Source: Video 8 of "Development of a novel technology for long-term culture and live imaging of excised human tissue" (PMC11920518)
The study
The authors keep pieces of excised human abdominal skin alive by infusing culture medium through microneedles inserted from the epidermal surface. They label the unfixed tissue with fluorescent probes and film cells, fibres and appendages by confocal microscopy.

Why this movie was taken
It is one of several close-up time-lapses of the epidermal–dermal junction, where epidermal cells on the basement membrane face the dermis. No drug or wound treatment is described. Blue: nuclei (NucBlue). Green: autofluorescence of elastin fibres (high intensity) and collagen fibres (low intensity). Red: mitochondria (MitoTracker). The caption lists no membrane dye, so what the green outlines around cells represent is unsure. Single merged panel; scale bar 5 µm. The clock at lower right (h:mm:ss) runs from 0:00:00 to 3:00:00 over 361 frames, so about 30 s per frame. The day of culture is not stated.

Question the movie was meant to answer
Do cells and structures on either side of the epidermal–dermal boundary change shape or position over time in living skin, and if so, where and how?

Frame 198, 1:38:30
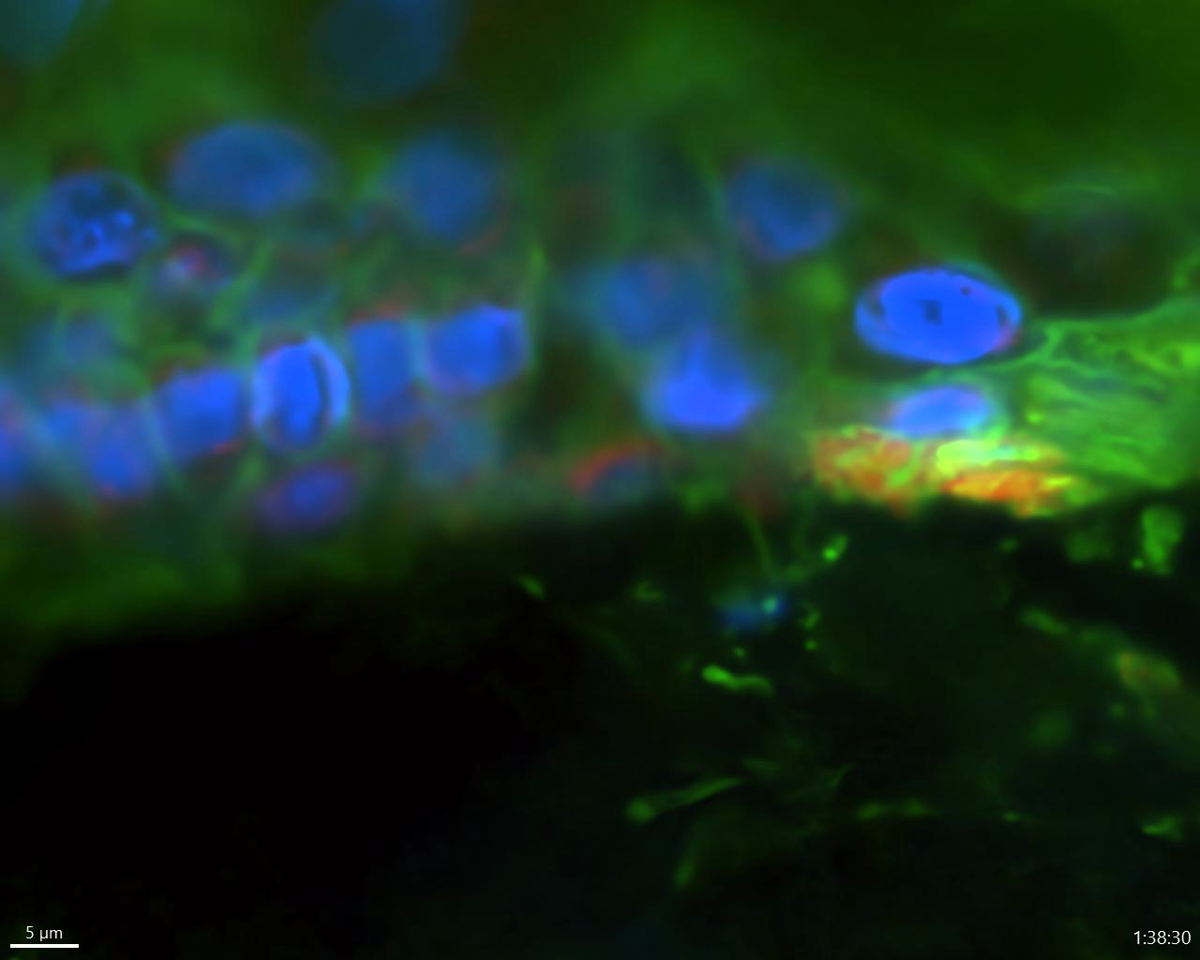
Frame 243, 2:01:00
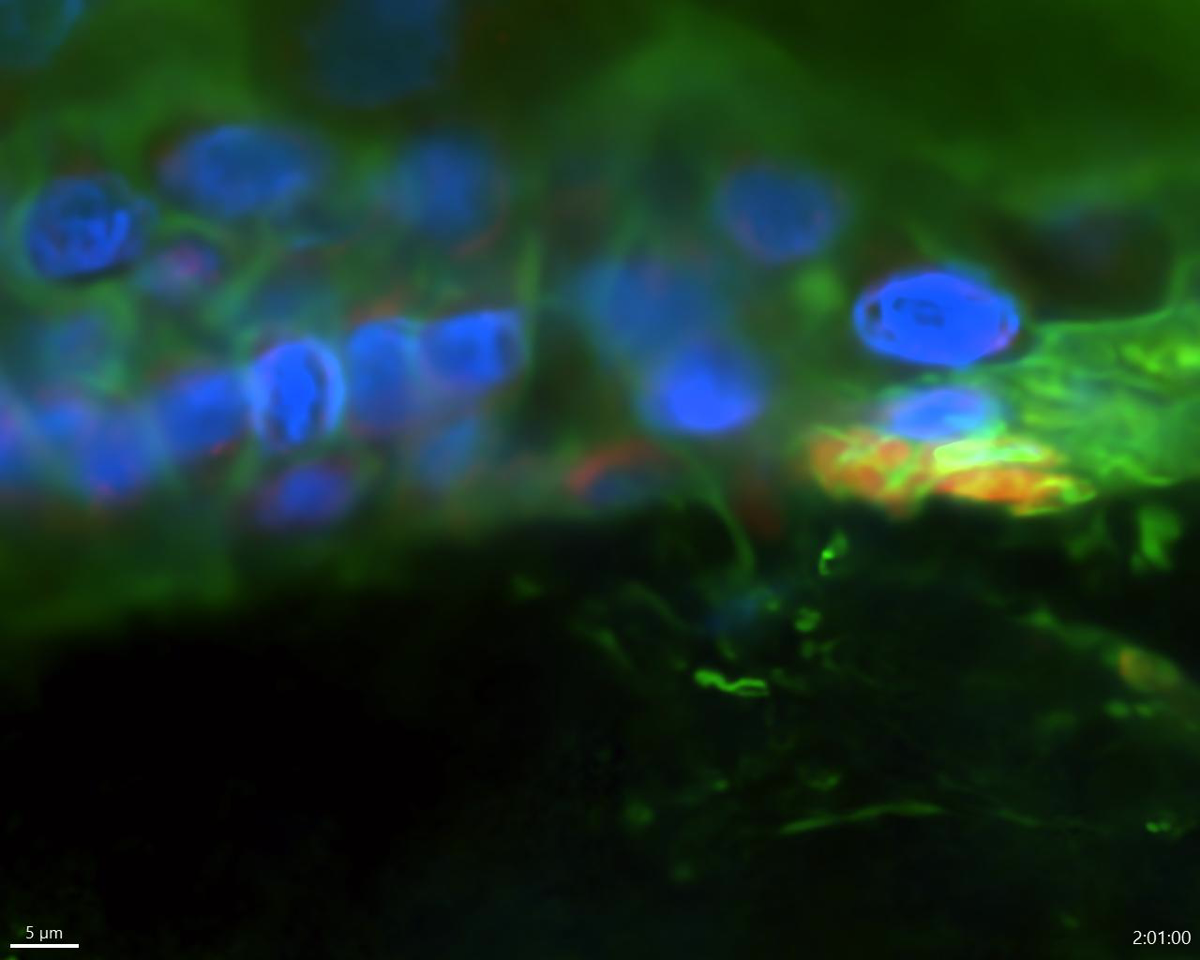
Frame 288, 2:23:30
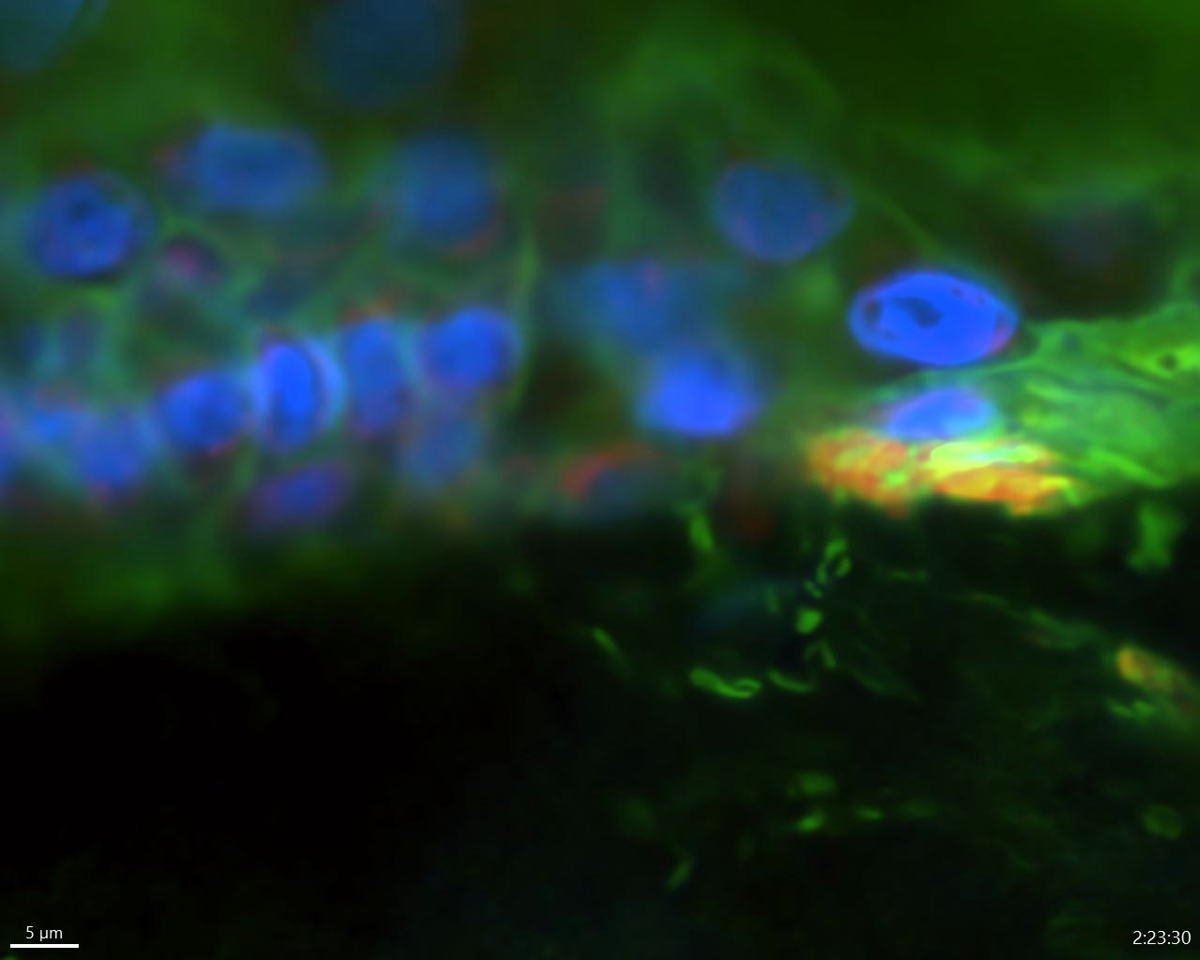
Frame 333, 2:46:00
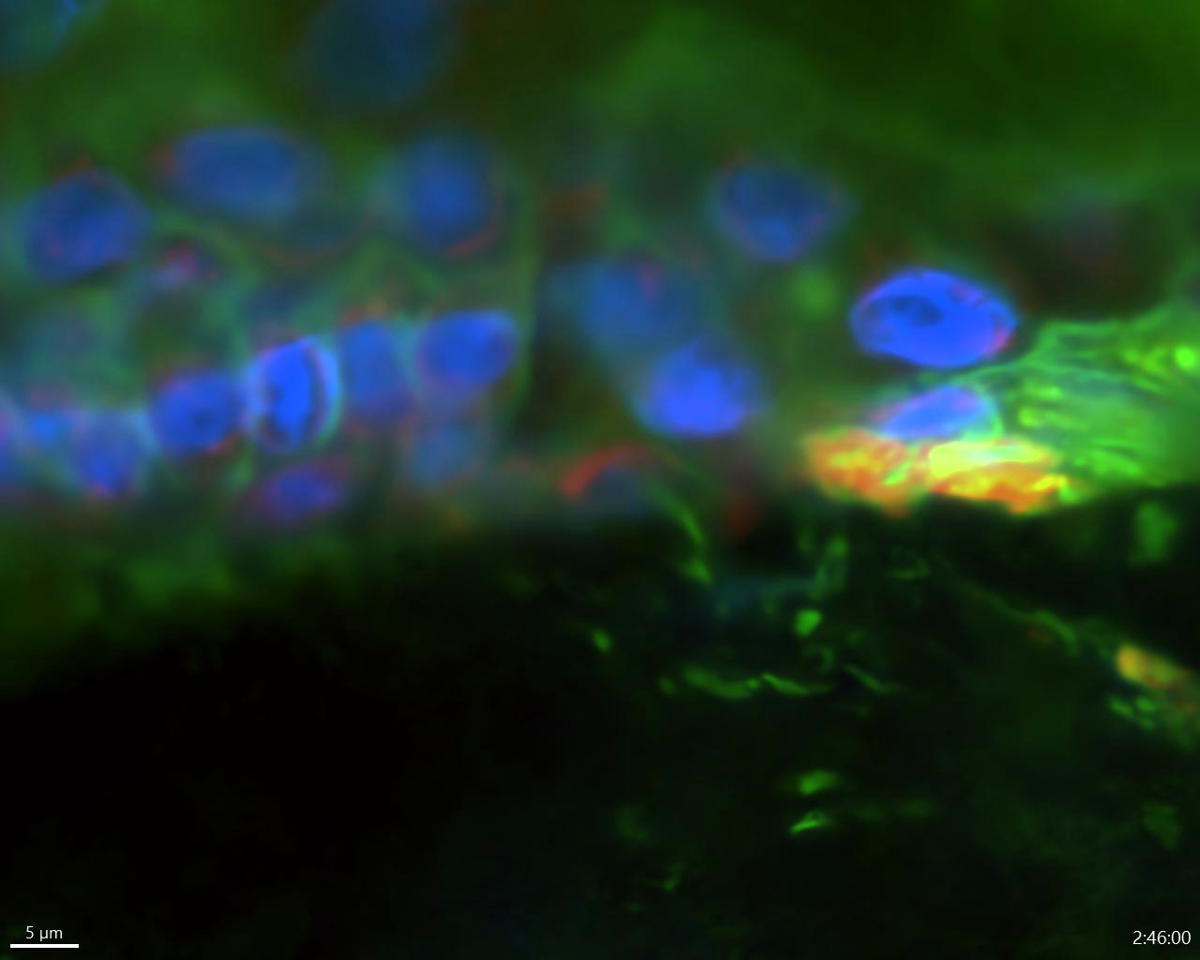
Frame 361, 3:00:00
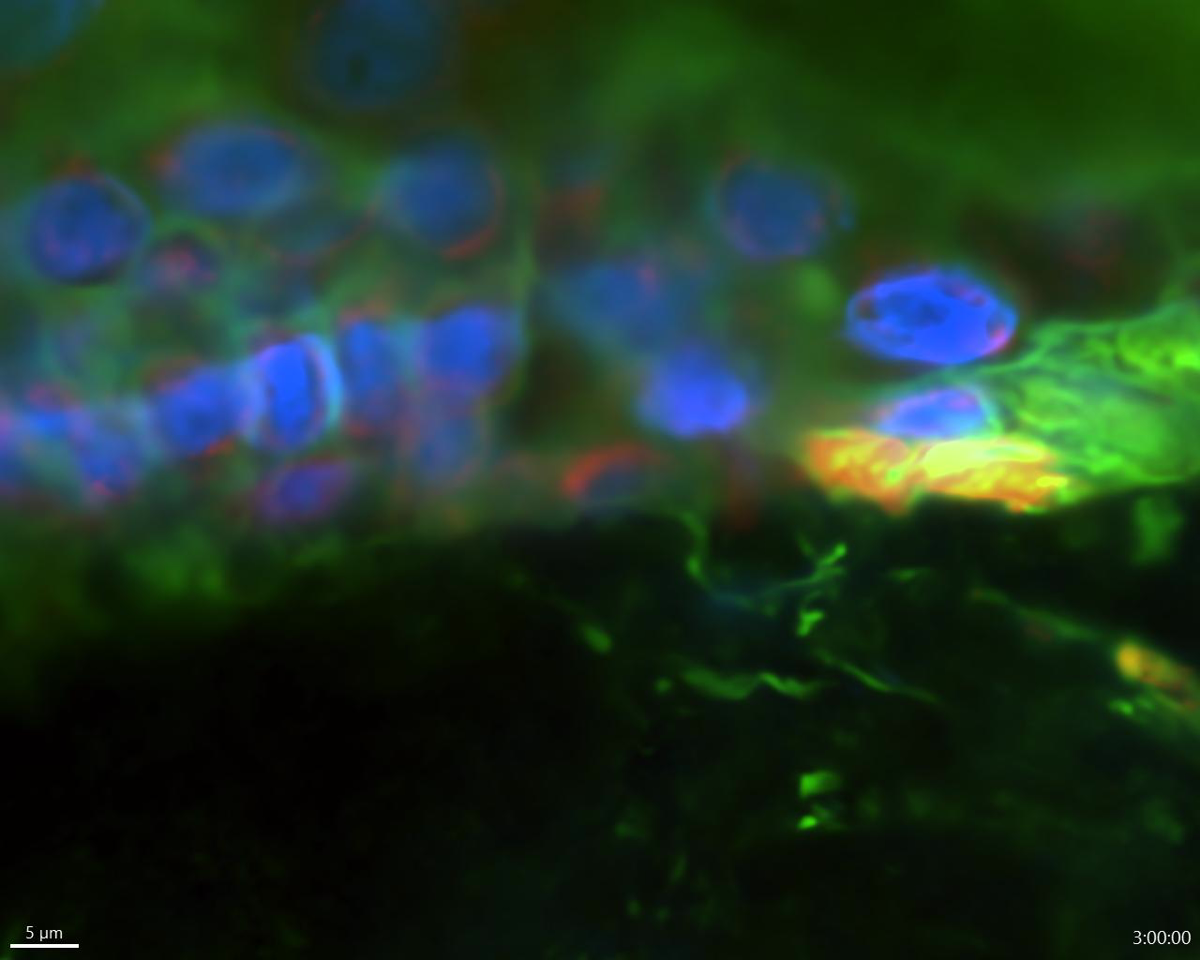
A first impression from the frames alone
A MitoTracker-rich patch without a visible nucleus emerges on the dermal side and shifts in the same direction as the strand. Frames: the patch is hard to see before about 1:20, then enlarges, extends below the junction and persists beside the strand, moving about 2–2.5 µm the same way. Inference: it could be a mitochondria-containing process of a dermal cell, or of an epidermal cell reaching across the boundary, that pulls the strand. It appears while MitoTracker in the basal row is falling, so a general gain in signal does not explain it. Entry from another depth remains possible.

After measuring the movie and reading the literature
A red tongue appears under the skin's epidermis
In one place in one movie, a blurred tongue of mitochondrial stain joined to the epidermis appears just below it and shifts about 1.5-2 µm sideways beside a moving fibre, but a single optical plane cannot show whether it grew there or slid in from another depth, and it does not lead the fibre.

This cannot be settled in one optical plane: no depth stack, membrane dye or cell-type marker accompanies the movie. What is seen is one patch, in one movie.

Red signal absent below the junction in frames 61-141 rises from about frame 151 and plateaus near frame 241, while control areas stay flat over that rise. It has no visible nucleus and is about 3 µm wide. Its edges move 2.0 µm left, about 1.5-1.8 µm after subtracting epidermal drift. A red-excess map shows it is not an isolated dermal body but a finger hanging from the basal layer. An epidermal owner is therefore more likely than a dermal one; that is inference.

Did it grow, or come into focus? I first favoured field-wide focus drift, because the dermis is replaced early on and a blue dermal pair blurs just as the patch appears. The missing test went largely against that. Seven of seven epidermal objects keep their pattern at 0.93-0.98 over frames 151-241, and the same measure falls to 0.31-0.73 for all seven during the early settling. Yet 6 of 19 dermal tiles change strongly over the same frames. The change is thus mainly local and dermal-side. A basal process may have extended, or may have slid or tilted in from the next depth along with nearby dermis; its blurred edge keeps the second alive. I give about 32 % to extension, 38 % to local sliding, 20 % to whole-field focus.

Pulling on the strand is not supported. The strand travels about 5 µm and is moving while the patch centre is still; edge timings disagree, one edge earlier and one later, so no lead is shown. The reader's point about falling basal stain is also weak: basal red was nearly flat by then.

Repetition is poor. By eye, no such tongue was seen in the one other junction movie with a mitochondrial channel (MOESM3). In the membrane-dye movie (MOESM9), red extensions fill the gap below the basal row, but the dermis in view changes almost completely and basal red rises too.

The authors already state that epidermal membranes extend toward the dermis in this very movie, without naming mitochondria or measuring it. Figures 2 and 3 do not show it. Seven searches found nothing closer. What is left as new is narrow: one mitochondria-stained, nucleus-free tongue, its timing and its shift.

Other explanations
A. Whole-field focus drift, about 20 %. My first reading; the test I then ran went largely against it (7 of 7 epidermal objects hold). For: strong early drift, blurred patch, dermal change. A small shift that broad, blurred nuclei cannot register remains possible, though the sharper orange block (0.93) and large nucleus (0.98) also hold.

B. Dermal-cell, melanocyte or Langerhans-cell process, about 8 %. For: no nucleus. Against: joined to the basal row. No lineage marker.

C. The patch pulls the strand, at most 5 % (can overlap with the others). For: same direction. Against: strand goes 770 to 757 px over fr 176-216 while the patch centroid stays at 765-769 over fr 181-221. Best lag has the patch later by about 15-20 frames for centroid and right edge (r 0.60, 0.73). The left edge gives the opposite, patch earlier by about 5 frames (r 0.56), so the timing test is inconclusive.

D. Gain, bleaching, or bleed-through, about 2 %: controls, basal red and R/G ratio.

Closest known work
PMC11920518 (opened, whole text): nearest known; same movie, already claims epidermal extension toward the dermis in Video 8. Left as new: only that one such tongue carries MitoTracker signal without a visible nucleus, with its timing and shift, in 1 movie.

PMC7760980 (opened, keyword passages only): basement membrane review; passages returned cover rete ridges, no live processes.

PMC9213820, PMC11019137, PMC8764085, PMC4691026 (search openings only, not opened): junction structure or topography; openings describe no live mitochondria-bearing process. Seven searches gave nothing closer in openly licensed titles and abstracts.

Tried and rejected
Whole-field focus drift was my leading reading; demoted after checks. Correlations offered for it were weak: patch vs blue peak r -0.95 but increments -0.24; vs orange block 0.97, increments +0.57; vs yellow spot 0.89, increments -0.60. The orange block and yellow spot brighten steadily through the movie, not specifically during emergence, so they are not evidence for it. The blue pair's centroid also jumps about 14 px left at fr 211-221, so it may move or disperse as well as defocus. Gain, bleaching and repeats rejected. Synthetic shift control recovered correctly; chained dermal drift is unreliable early because content changes. Neighbour tracker after fr 271 dropped (jumped object). First registration script failed and was rerun.

